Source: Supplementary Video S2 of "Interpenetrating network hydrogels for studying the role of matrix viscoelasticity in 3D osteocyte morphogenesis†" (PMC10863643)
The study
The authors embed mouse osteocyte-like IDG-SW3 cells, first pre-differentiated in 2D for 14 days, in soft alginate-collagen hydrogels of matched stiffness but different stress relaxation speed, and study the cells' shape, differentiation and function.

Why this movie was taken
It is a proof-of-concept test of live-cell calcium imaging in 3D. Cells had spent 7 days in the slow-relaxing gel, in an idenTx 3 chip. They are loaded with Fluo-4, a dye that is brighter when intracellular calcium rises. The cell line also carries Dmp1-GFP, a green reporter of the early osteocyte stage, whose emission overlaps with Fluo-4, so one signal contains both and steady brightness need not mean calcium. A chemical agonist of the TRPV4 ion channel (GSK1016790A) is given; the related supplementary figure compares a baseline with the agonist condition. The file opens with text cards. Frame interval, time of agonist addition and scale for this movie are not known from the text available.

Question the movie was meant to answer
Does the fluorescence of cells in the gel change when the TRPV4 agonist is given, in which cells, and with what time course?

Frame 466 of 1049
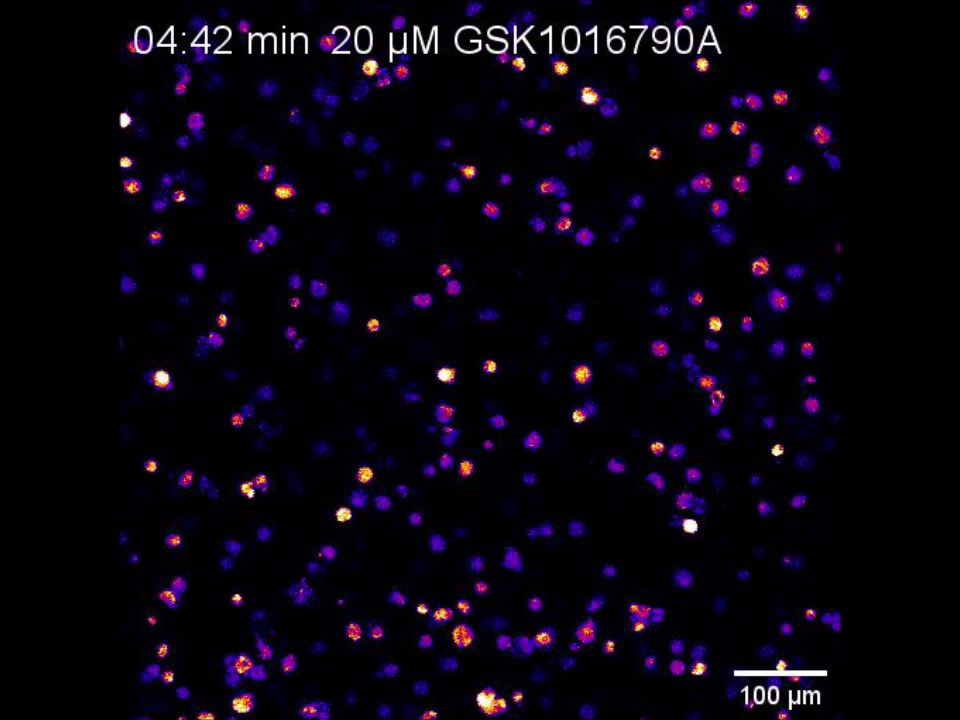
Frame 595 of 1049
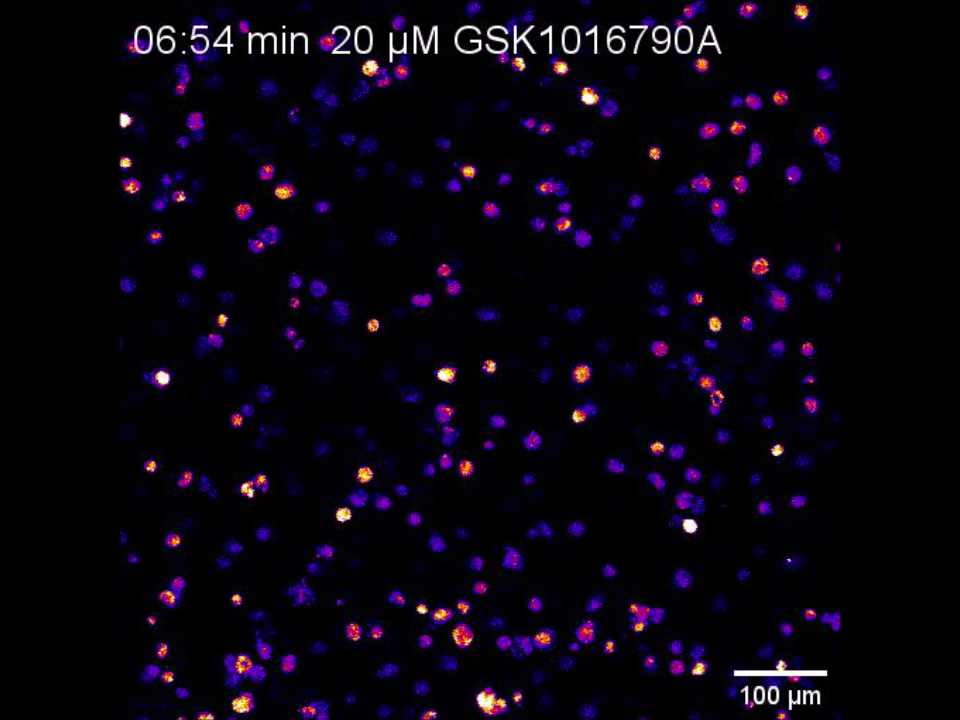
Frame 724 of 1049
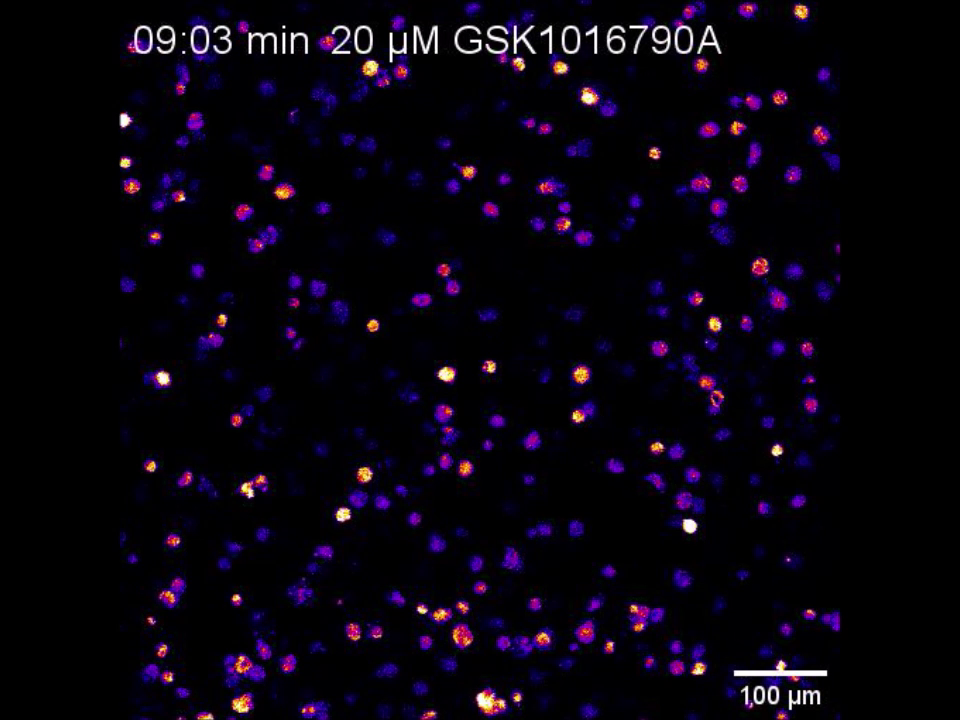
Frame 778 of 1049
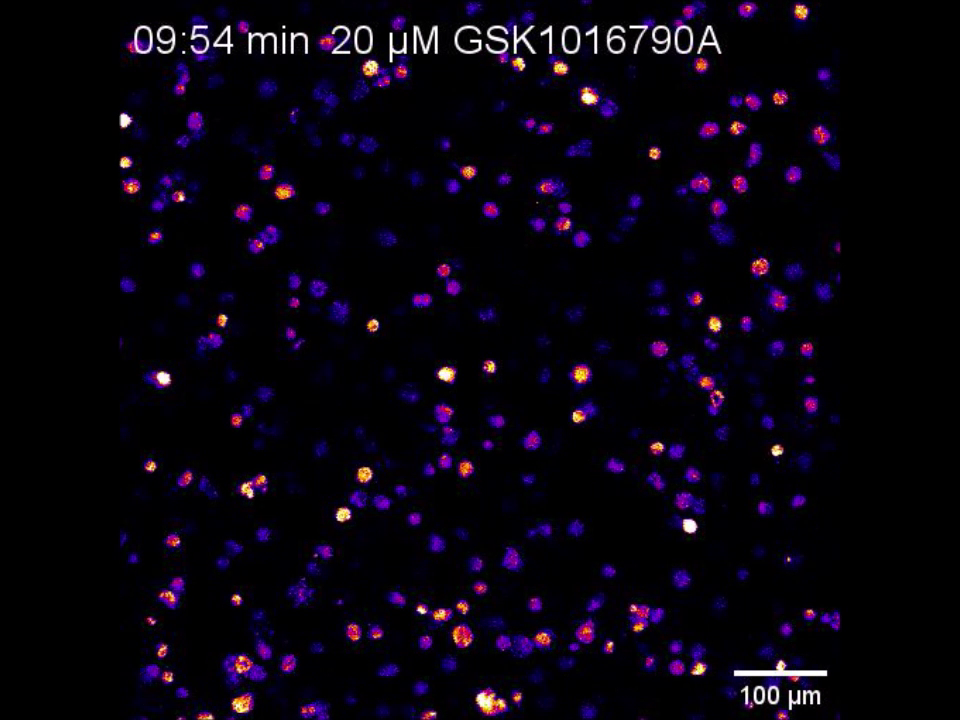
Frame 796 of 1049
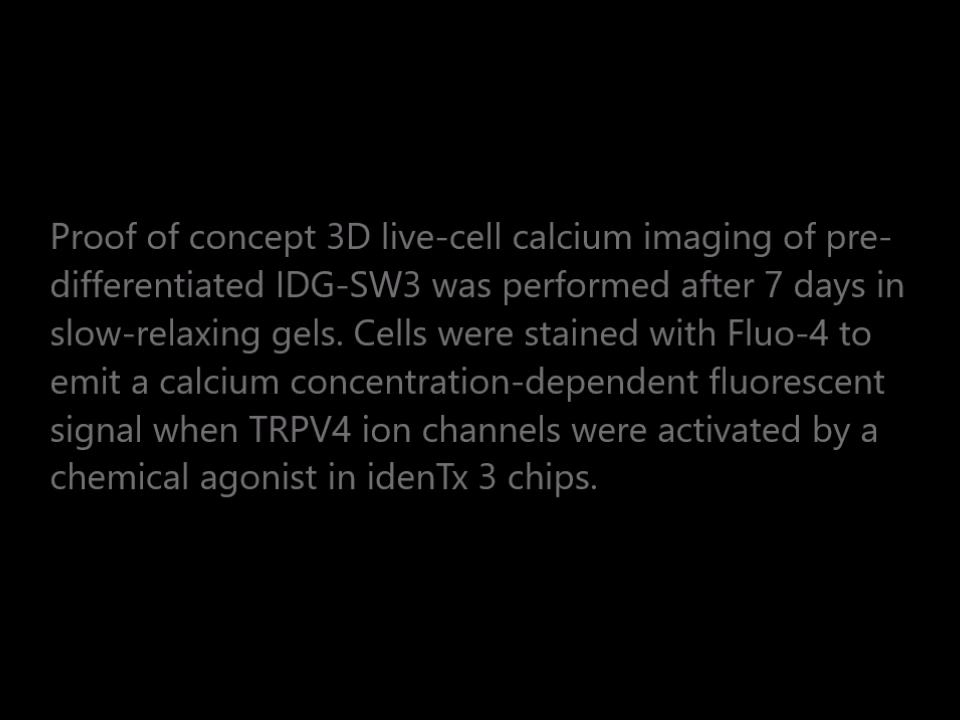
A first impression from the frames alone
No further cells are recruited while the local agonist dose should still be climbing. No clear new transient appears for over five minutes after the early events. If the first cells answered a nanomolar leading edge, local drug should have kept rising, possibly by orders of magnitude. Cells with fewer or less sensitive channels should then have joined later. Their absence suggests an all-or-none split between competent and incompetent cells, desensitisation by slowly rising drug before threshold is reached, or an initial trigger that was not the drug itself, such as a fluid disturbance or released ATP. This is a sharper puzzle than a low responder fraction alone.

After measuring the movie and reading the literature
Strong calcium responses stop after one crossing front
After a drug was added to bone cells in a gel, 16 of 209 measured cells flashed with calcium, roughly in order across the field, and no comparably strong flash began in the next seven minutes; weaker ones could have been missed, and because the gel moved as the drug arrived, the cause cannot be told.

What cannot be settled comes first. There is one agonist movie, with no vehicle, blocker, tracer or ionomycin, so the cause of the silence is untested. Weak late responses are not excluded either.

What is seen: of 209 cell regions followed over ten minutes, 16 show strong calcium-like transients, one each, beginning 81-177 s into the record; agonist was given at 60 s. None begins in the remaining seven minutes. The observation therefore holds for strong events, and from about 3:00, earlier than stated. Real early transients moved to late times were found again in 93-94% of trials at full size, but in 69% at half size and 32% at quarter size, and in only 7% at quarter size among the brightest cells. A few weak late blips exist; some analyses show slightly more upward than downward ones, others do not.

Two features change the puzzle. The responses are ordered in space: lower cells fire first, at about 0.14 s per pixel or 7.6 µm/s (10 strongest cells, rho -0.89, p about 0.001; stable without drift removal and on leaving any cell out). The authors' own six boxed cells show the same trend, at p 0.051. The recruitment window is thus about the time a front takes to cross the field.

Second, the image shifts by about 2.4 µm at 63-75 s. Afterwards 43 cells brighten and 59 dim with matching time courses (r 0.99), which I infer to be displacement through a 12 µm stack. This change also runs bottom to top with nearly the same slope (79 cells). Drug arrival and mechanical disturbance travel together, so timing cannot separate them.

I favour drug within the front (60%), because agonist was injected on one side, many transients outlast flow-evoked spikes, and responders do not drift more than other cells. A mechanical trigger keeps 25%. Responders are enriched in the top band (9 of 15), which neither simple account predicts. A small competent pool is the simplest reason for silence, perhaps with desensitisation, known for this drug. That the local dose kept climbing is unmeasured; the authors call diffusion unknown.

Fig. S6 plots eight selected traces, all rising by about 3:05, without discussing later silence, front or drift; Fig. 6 shows other experiments. The nearest paper reports a transient response in about 46% of retinal ganglion cells. New here is only the ordered onset and absence of strong later recruits in one movie. Practical lesson: sustained rises after manual injection may be focus drift.

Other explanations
1. Mechanical or poroelastic trigger, 25%. For: shift at 63-75 s; the drift and calcium slopes nearly match. Against: longer transients than S3 spikes; responders are enriched where drift is weaker (9 of 15 in the top band holding 61 of 209 cells, p 0.014; drift size by band); responders do not drift more than others (median 0.13 vs 0.15). The top enrichment is also not what the simplest drug gradient from the bottom predicts.
2. Desensitisation by a slow ramp, 15%. For: checks. Against: nothing here tests it.
3. Dose flat or falling after 3 min, about 10%. Local dose unmeasured; the authors call diffusion in the gel unknown. It would remove the premise.
4. Weak late recruitment missed, about 30% that some exists (separate from the shares above). For: recall only 32% at quarter size and 7% in the brightest third; a few late blips. Slow sustained rises would look like drift. Against: blank late hits 0 of 194.
5. Released ATP wave. Compatible with ordered onset; no evidence separates it.
6. Dye or reporter masking. Responders are dimmer than others (median 17 vs 31, p 0.001), partly because a relative threshold favours dim cells.

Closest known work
Nearest: PMC6198093 (opened, passages): 25 nM GSK101 on mouse retinal ganglion cells; about 46% respond, peaks inactivate, repeat doses give smaller or no responses. Same: partial responder pool, transient response. Differs: dissociated neurons, perfusion, no spatial front, larger fraction.
PMC3038856 (opened, passages): 10 nM in HeLa-TRPV4; calcium peak at 1.9 min, raised over 30 min, current tau 0.8 min. Same: drug, early peak. Differs: overexpression, sustained calcium.
PMC4836367 (opened, passages): arterial endothelium recruits more cells as acetylcholine rises; the contrasting expectation, another receptor.
PMC10178441 (opened, passages): GSK1016790A and Yoda1 in chondrocytes; no dose-ramp recruitment in what I read.
PMC6351496 (opened; one passage, plus abstract): agonist alters TRPV4 at the membrane.
Left as new: the ordered onset and the later lack of strong recruits in 16 of 209 IDG-SW3 cells in one gel movie. No matching report in 9 searches of titles and abstracts.

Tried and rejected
- Event counts before drift removal: at 60-90 s downward events were as common as upward, so these were not used as responders.
- Slow rises to plateau as TRPV4 calcium entry in general: rejected because similarly timed falls mirror them (43 up, 59 down, r 0.99). Individual sustained responders may hide among them.
- Cell 203 as a late responder: inspected, not convincing.
- Onset against x: no relation.
- First S3 run gave undefined values; redone.
- Authors' boxed cells: a check used a wrong neighbour; corrected list gives rho -0.84, p 0.051, so six cells alone do not reach 0.05.
- Claim that power is high for all events: withdrawn after scaled transplants.

